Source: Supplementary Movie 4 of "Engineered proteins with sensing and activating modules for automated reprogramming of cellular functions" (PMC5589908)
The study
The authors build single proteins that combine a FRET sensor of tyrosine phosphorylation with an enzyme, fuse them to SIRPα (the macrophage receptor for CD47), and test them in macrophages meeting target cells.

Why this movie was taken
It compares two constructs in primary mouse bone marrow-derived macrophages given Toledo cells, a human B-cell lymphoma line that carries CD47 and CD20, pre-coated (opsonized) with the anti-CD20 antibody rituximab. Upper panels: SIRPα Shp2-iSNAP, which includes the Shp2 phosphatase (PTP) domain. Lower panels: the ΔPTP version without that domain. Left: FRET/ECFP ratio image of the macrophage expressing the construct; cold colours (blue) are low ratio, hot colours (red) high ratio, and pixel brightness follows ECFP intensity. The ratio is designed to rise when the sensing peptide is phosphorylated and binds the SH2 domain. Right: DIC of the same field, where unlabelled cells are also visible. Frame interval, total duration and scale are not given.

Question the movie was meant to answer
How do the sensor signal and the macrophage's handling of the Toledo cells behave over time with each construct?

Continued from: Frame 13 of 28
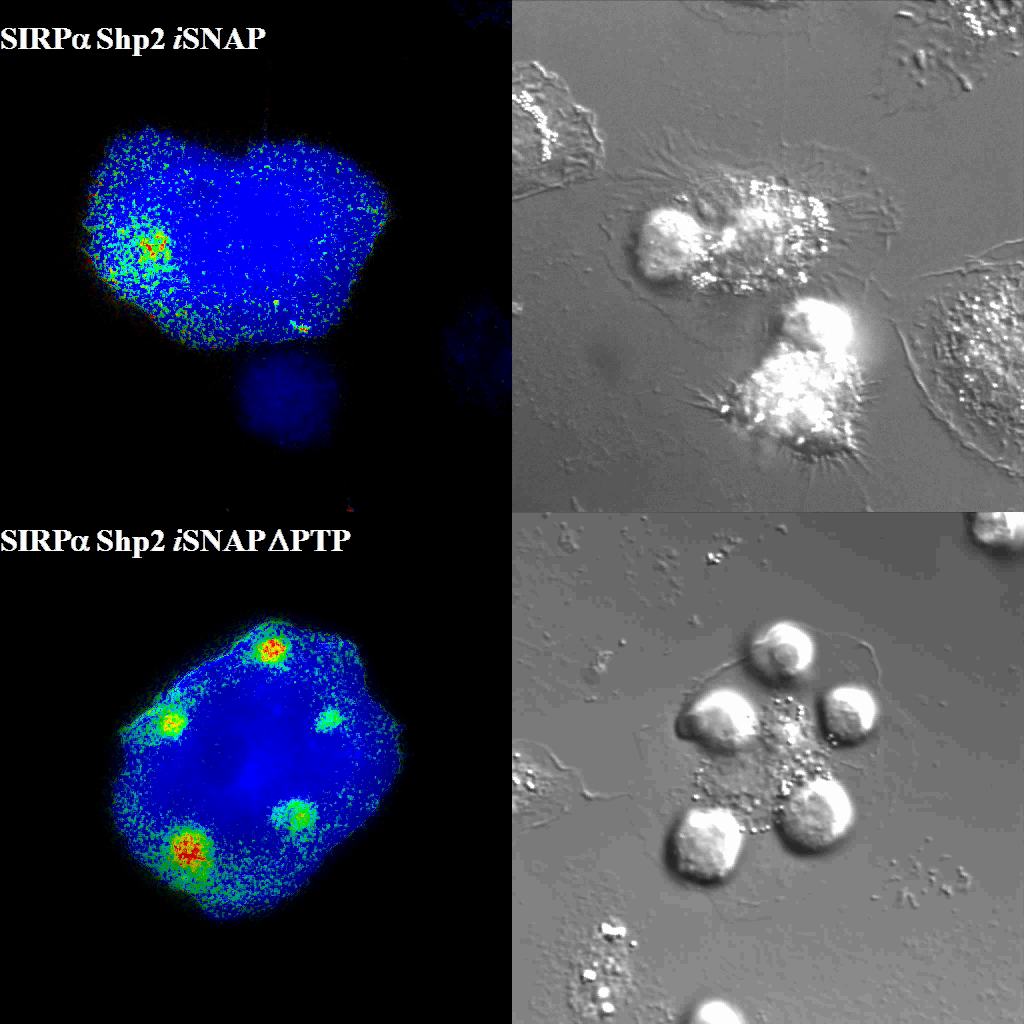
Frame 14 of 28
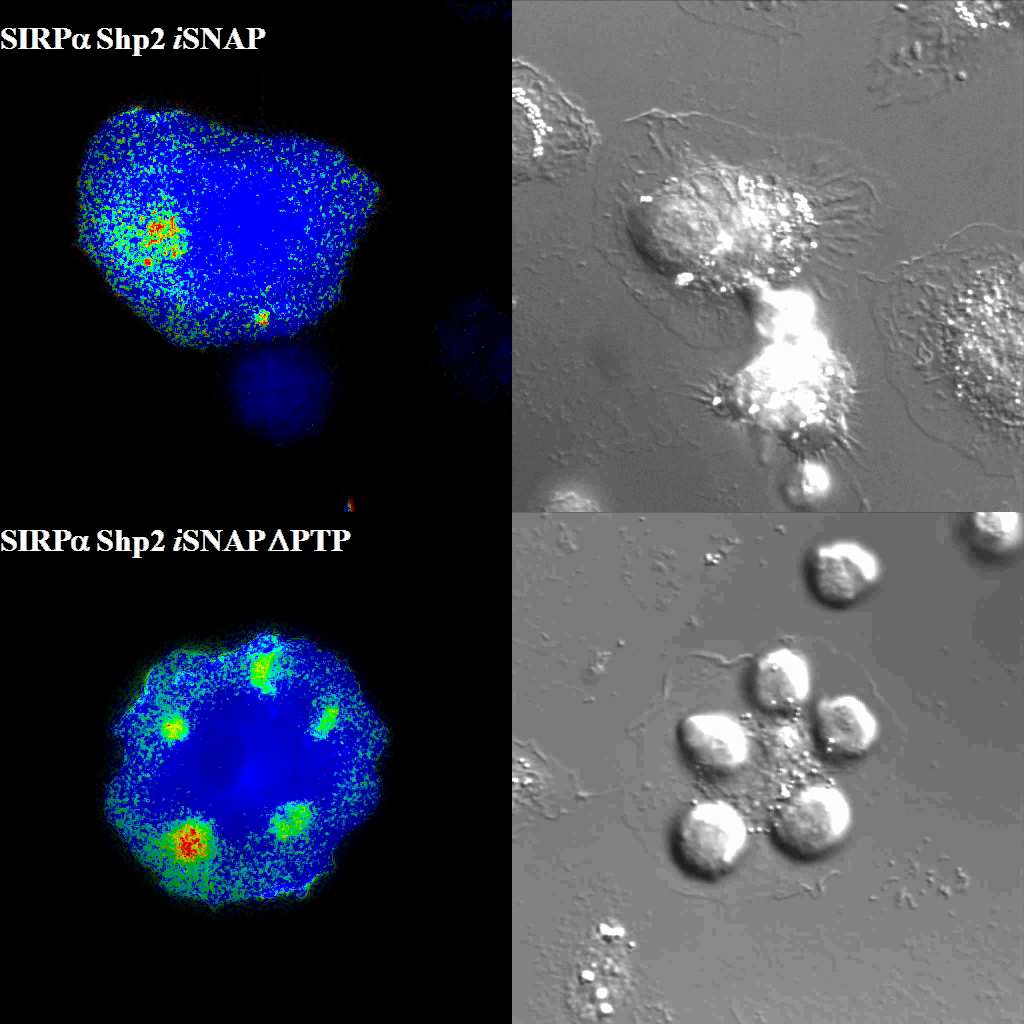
The full-construct macrophage has probably engulfed, or nearly engulfed, the target beside its granules. That target abruptly loses its bright, raised DIC profile and now looks flatter and continuous with the cell body, with macrophage granules around its far side. This fits actin-driven membrane closing over it and drawing it in, though DIC cannot prove the phagosome has sealed. The ratio patch there broadens and gains high spots, so sensor phosphorylation persists during uptake despite the tethered phosphatase. The second target stays lodged against the spiky cell, and its small contact spot shifts with it and intensifies.

The ΔPTP macrophage still holds all five targets as raised, refractile spheres, so binding and phosphorylation have not yet become visible engulfment. It spreads its lamella more evenly around them and the outermost target moves inward; that target's patch follows, elongating and weakening. The released phosphatase may favour uptake by countering SIRPα inhibition, but one target in one cell is thin evidence.

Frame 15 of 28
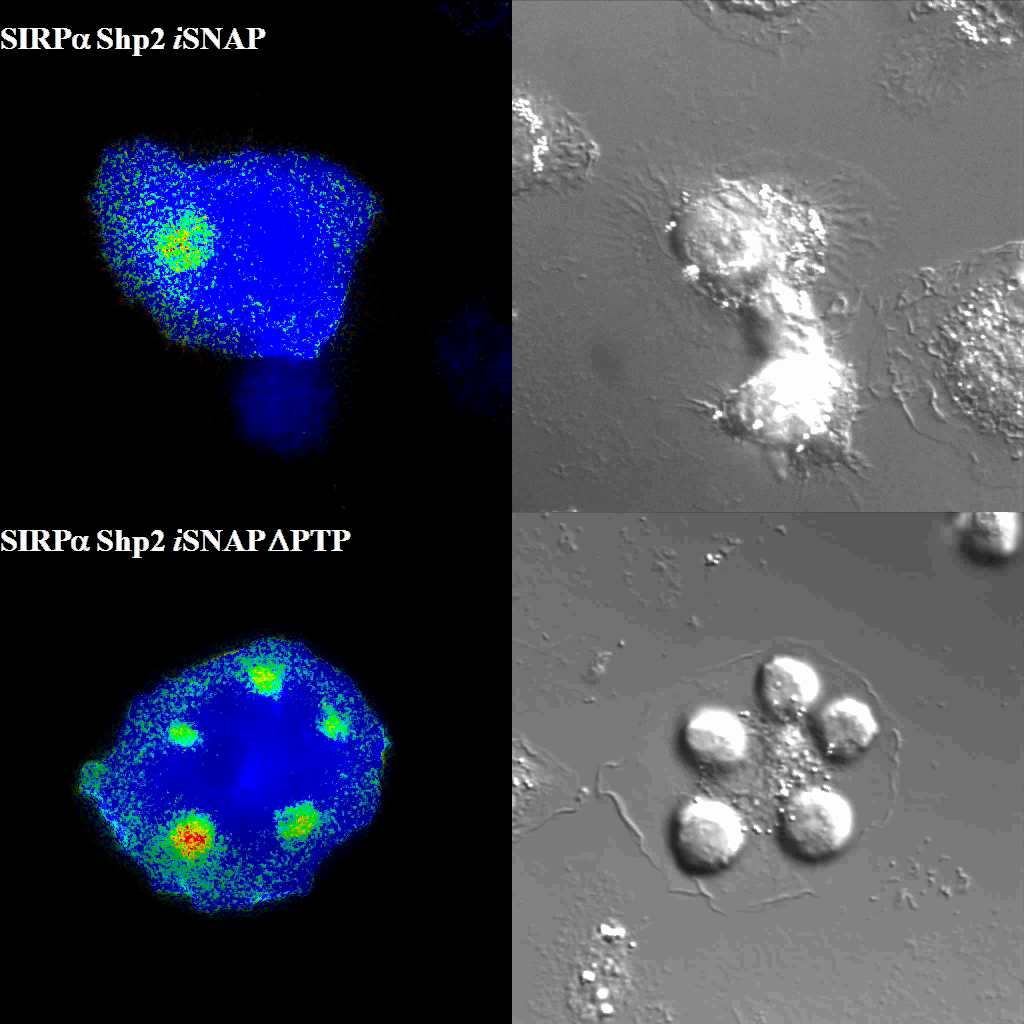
The full-construct macrophage appears to be drawing its first target deeper in. The target, still flat in DIC, moves inward as the adjacent lamella withdraws, leaving fibres. Its ratio patch travels with it and becomes a rounder disc close to target size with fewer high values. This fits sensor-bearing membrane surrounding a phagosome, supporting uptake. The loss of peaks could reflect released phosphatase or a fading kinase signal; one frame cannot separate these.

The second target loses its refractile sphere and looks drawn out between the macrophage and the spiky cell. The macrophage's margin extends toward the spiky cell, while the small contact spot disappears. This may be early uptake, squeezing between two cells, or loss of that contact.

The ΔPTP macrophage still holds five raised spheres, each with a patch. One formerly elongated patch becomes compact, and a new ruffled lobe on a target-free margin carries raised ratio. Its phosphorylation signal therefore persists without visible engulfment, strengthening the contrast, though still with only one cell per construct.

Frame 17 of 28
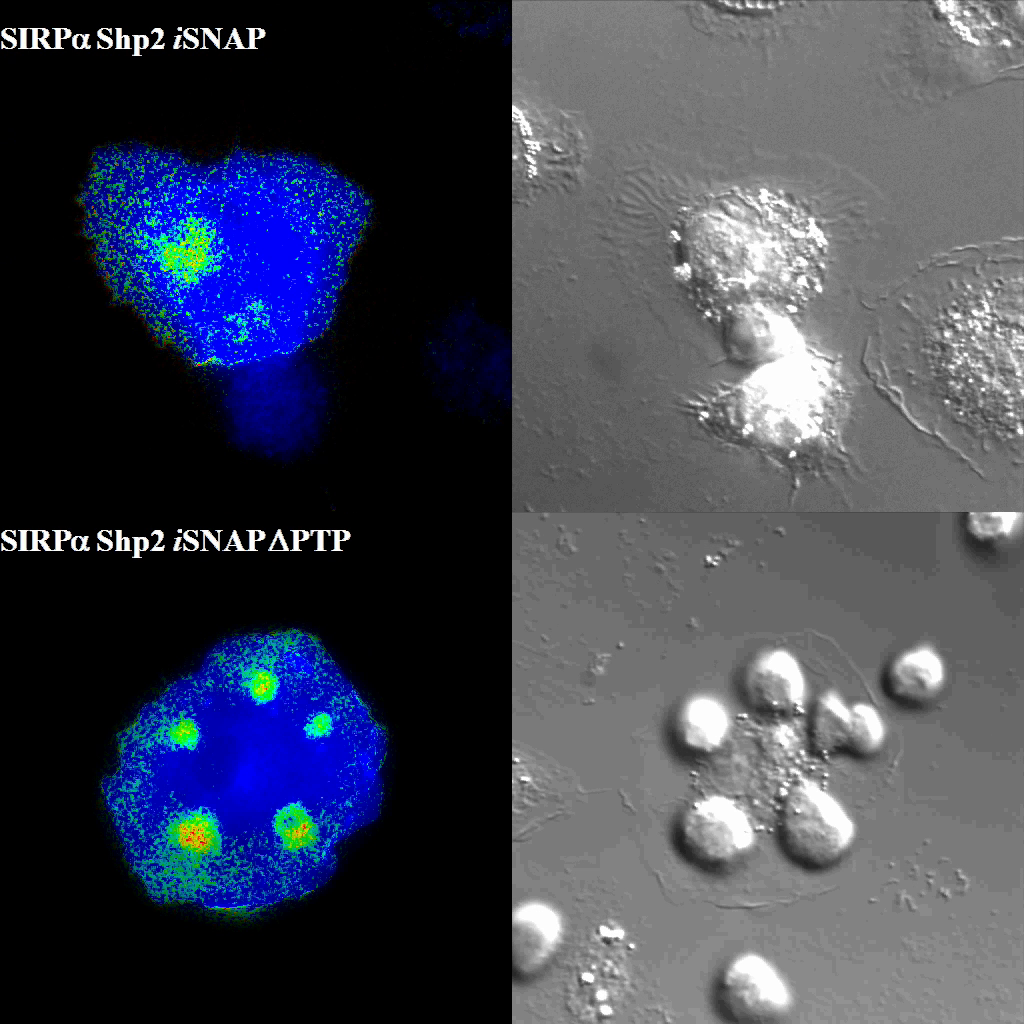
The full-construct macrophage now appears to be starting on its second target while keeping the first inside or nearly so. Its margin advances past the second target, lodged against the spiky cell. That target regains a round outline but stays less refractile than the ΔPTP targets, and a weak ratio patch forms over it and spreads by frame 17. The earlier contact was therefore not simply lost; this could be early wrapping, though the margin may only be sliding under or over the target. The first target stays flat among the granules. Its patch regains high peaks at frame 16 and loses them again, so the previous loss of peaks was probably fluctuation, not a sign of phosphatase action.

The ΔPTP macrophage still carries five raised targets on persistent, mostly compact patches; one patch strengthens beneath a target turning pear-shaped. Another bound target splits at frame 17 into two lobes, each narrower than a whole target, above one small patch; it is more likely one lymphoma cell changing shape than two cells touching. Ramos B cells coated with rituximab form such protrusions spontaneously and reversibly (PMC3022012), so macrophage pulling need not be the cause. Its side lobe retracts, taking its raised ratio along. Phosphorylated contacts remain stalled at binding.

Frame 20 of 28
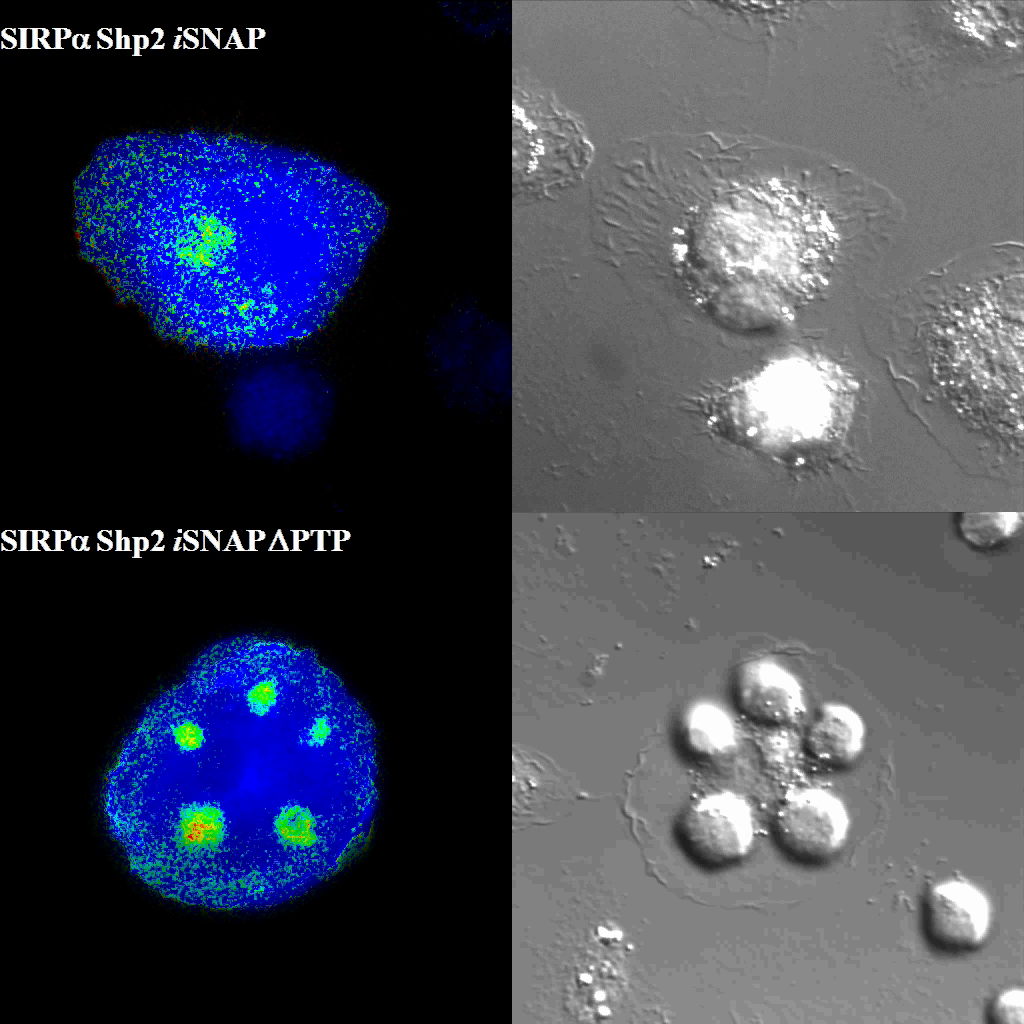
The full-construct macrophage has probably taken in its second target, or nearly so. Over frame 18 that target loses its round outline and flattens against the granule-rich body. By frame 20 it is an oval continuous with that body, drawn away from the spiky cell with a clear gap between them. The macrophage pulls it off its neighbour as its own margin withdraws slightly, so sliding under or over the target now looks less likely than wrapping, although sealing remains unproven. Small high spots appear in its ratio patch and move inward with it, while the first target's patch persists. Sensor phosphorylation therefore again accompanies uptake.

The ΔPTP macrophage still holds five raised cells on narrow patches. The target that was two-lobed is a single elongated body at frame 18 and round again by frame 20, and its patch stretches, then shrinks back, so the contact survives the target's shape change. Two apparent uptakes against none suggest phosphatase activity favours engulfment beyond binding, but only one cell represents each construct.

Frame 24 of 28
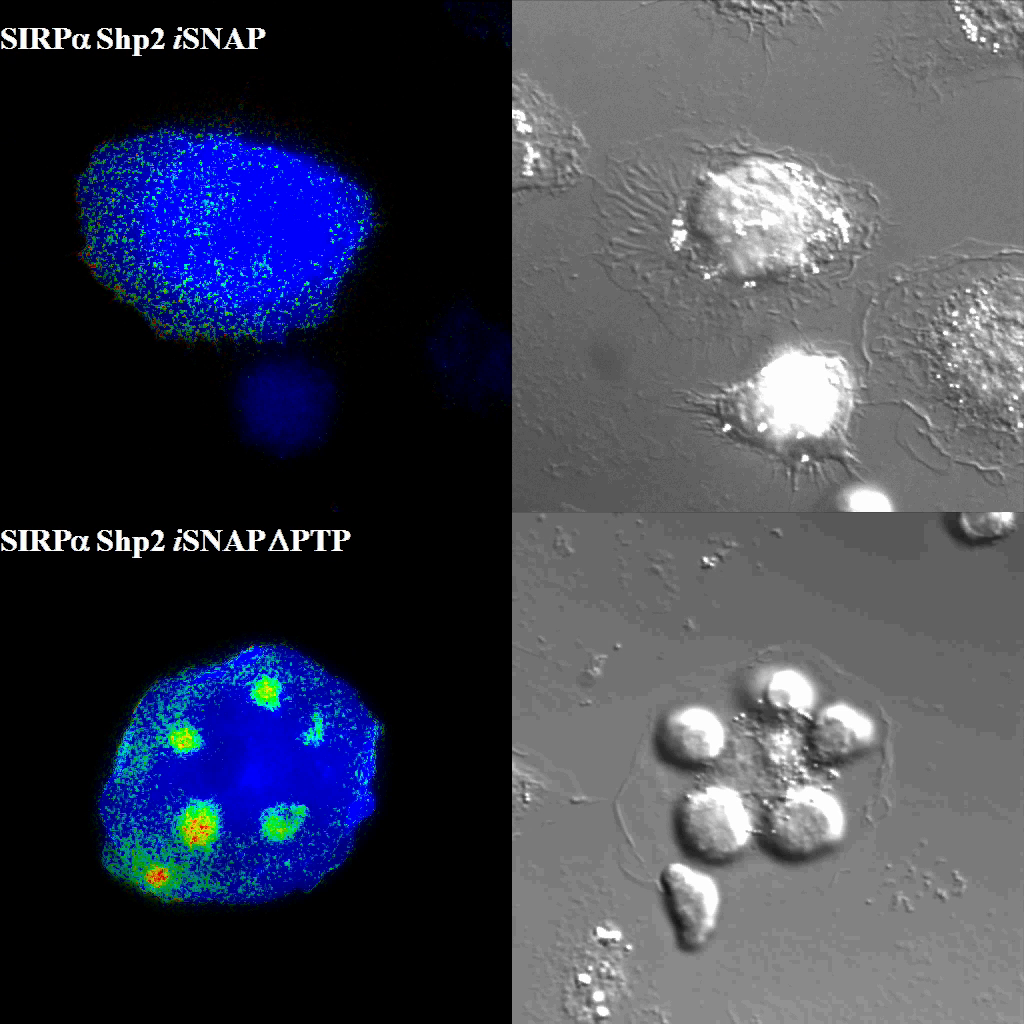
The full-construct macrophage appears to have finished taking in both targets, and its contact signals are switching off. The first patch drops sharply at frame 21 but lingers as a faint cloud to frame 23. The second target's high spot is still distinct at frames 21–22 and is gone by frame 23; by frame 24 neither patch stands out. Meanwhile the second target's oval outline disappears into a single rounded, granule-bordered cell body. Staged loss of both patches is more convincing than the earlier fluctuations. Released phosphatase may be dephosphorylating the sensor, but endogenous phosphatases, fading kinase input, SIRPα leaving the phagosomes or phagosome movement out of focus could also explain it.

The ΔPTP macrophage remains stuck at binding, with five raised targets on persistent patches, although one has become faint and ragged. It can still respond to new contact: a sixth target, already elongated when it reaches the margin at frame 21, gains a small spot by frame 22 that intensifies as the edge advances past it. By frame 24 that target narrows to a tip at the contact, under adhesive pull or through its own shape change, but is not wrapped.

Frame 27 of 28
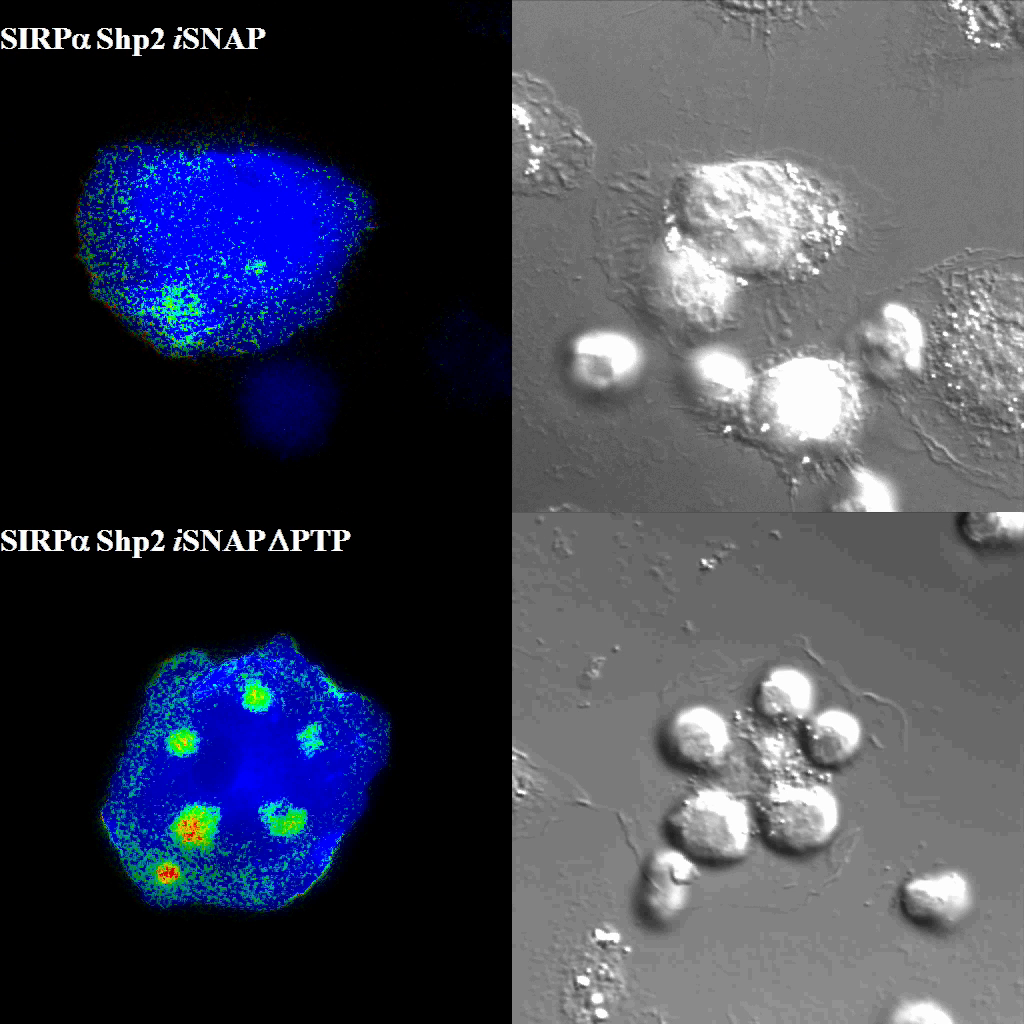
The full-construct macrophage binds a third target and signals again, so its earlier loss of signal did not mean the sensor was spent. A target settles beside its granule-rich body at frame 26 without a clear patch; by frame 27 a patch of intermediate ratio lies beneath its outer part. The field is softly focused at frames 25–26, so a weak early patch could be missed and the delay is uncertain. Sensor-bearing SIRPα is still at the surface and can be phosphorylated, which favours local switch-off at the first two targets over a general failure of the sensor. The new target already looks flatter and more textured than the ΔPTP targets, possibly early wrapping, but one frame cannot show uptake. A small raised spot at the body's edge may be another contact or residual phagosome signal.

The ΔPTP macrophage still holds its five targets on persistent patches. Its sixth target shifts inward, with a compact upper part over the strong contact spot and a trailing part outside the margin. Adhesive pulling, partial wrapping or the target's own shape change could produce this. Binding and sustained phosphorylation still do not produce visible engulfment there.

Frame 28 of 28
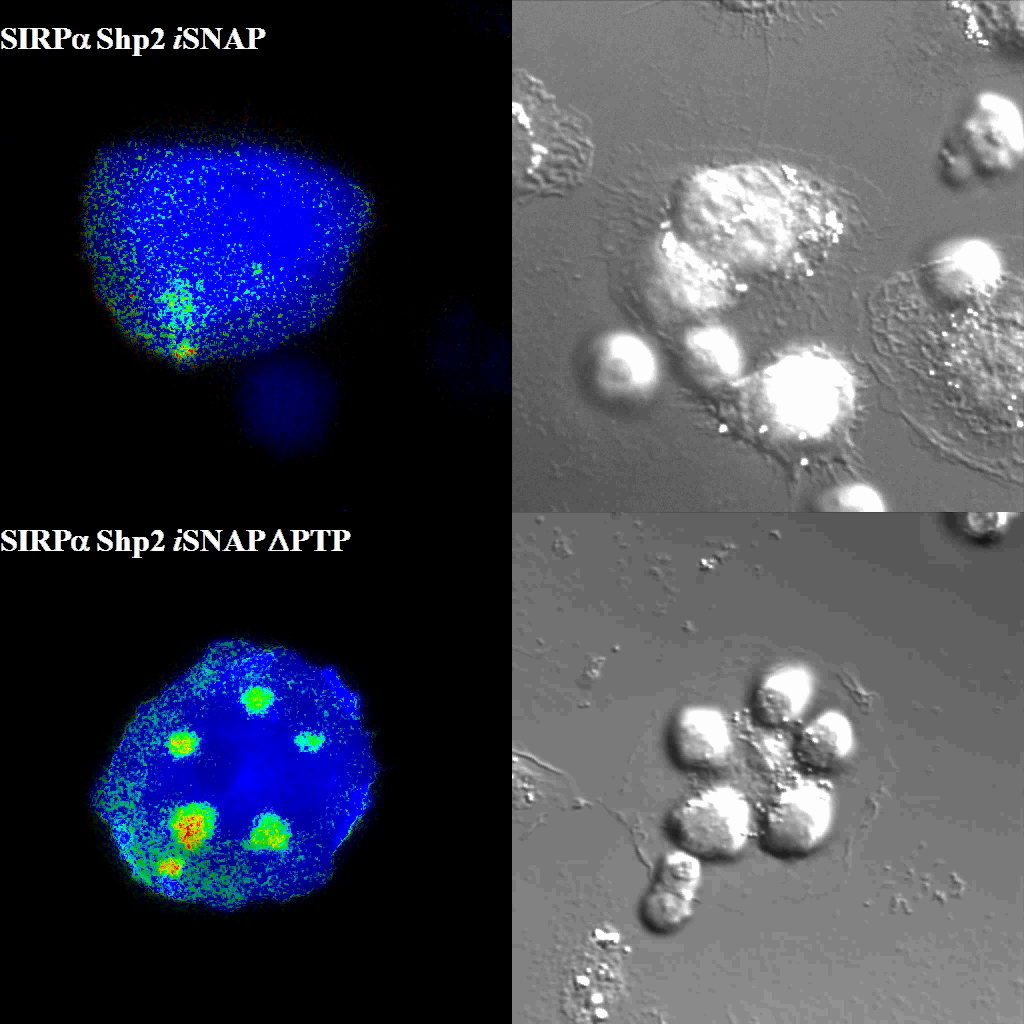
The full-construct macrophage opens a fourth contact while apparently still processing its third target. Its margin extends toward the spiky cell and meets a round cell lodged there, which shifts toward the macrophage; a small, intense ratio spot appears at that meeting point, so the sensor can still respond strongly. The third target stays flat and textured against the granule-rich body as its patch narrows. This fits early uptake, but neither closure nor signal switch-off can be established.

The ΔPTP macrophage still carries five raised targets on phosphorylated contacts, and one ragged patch becomes compact again. The sixth target's waist deepens until it looks two-lobed, while its spot weakens. A tight phagocytic cup or adhesive pulling could squeeze it, but a spontaneous protrusion is as likely: an unattached round cell in this field was two-lobed at frame 12, and rituximab-coated Ramos B cells form such protrusions unaided (PMC3022012).

Overall, both constructs report contact phosphorylation, but only the full construct shows apparent complete uptake. That fits tethered phosphatase favouring engulfment, though one cell per construct cannot prove it and the frames do not show which substrate it acts on.

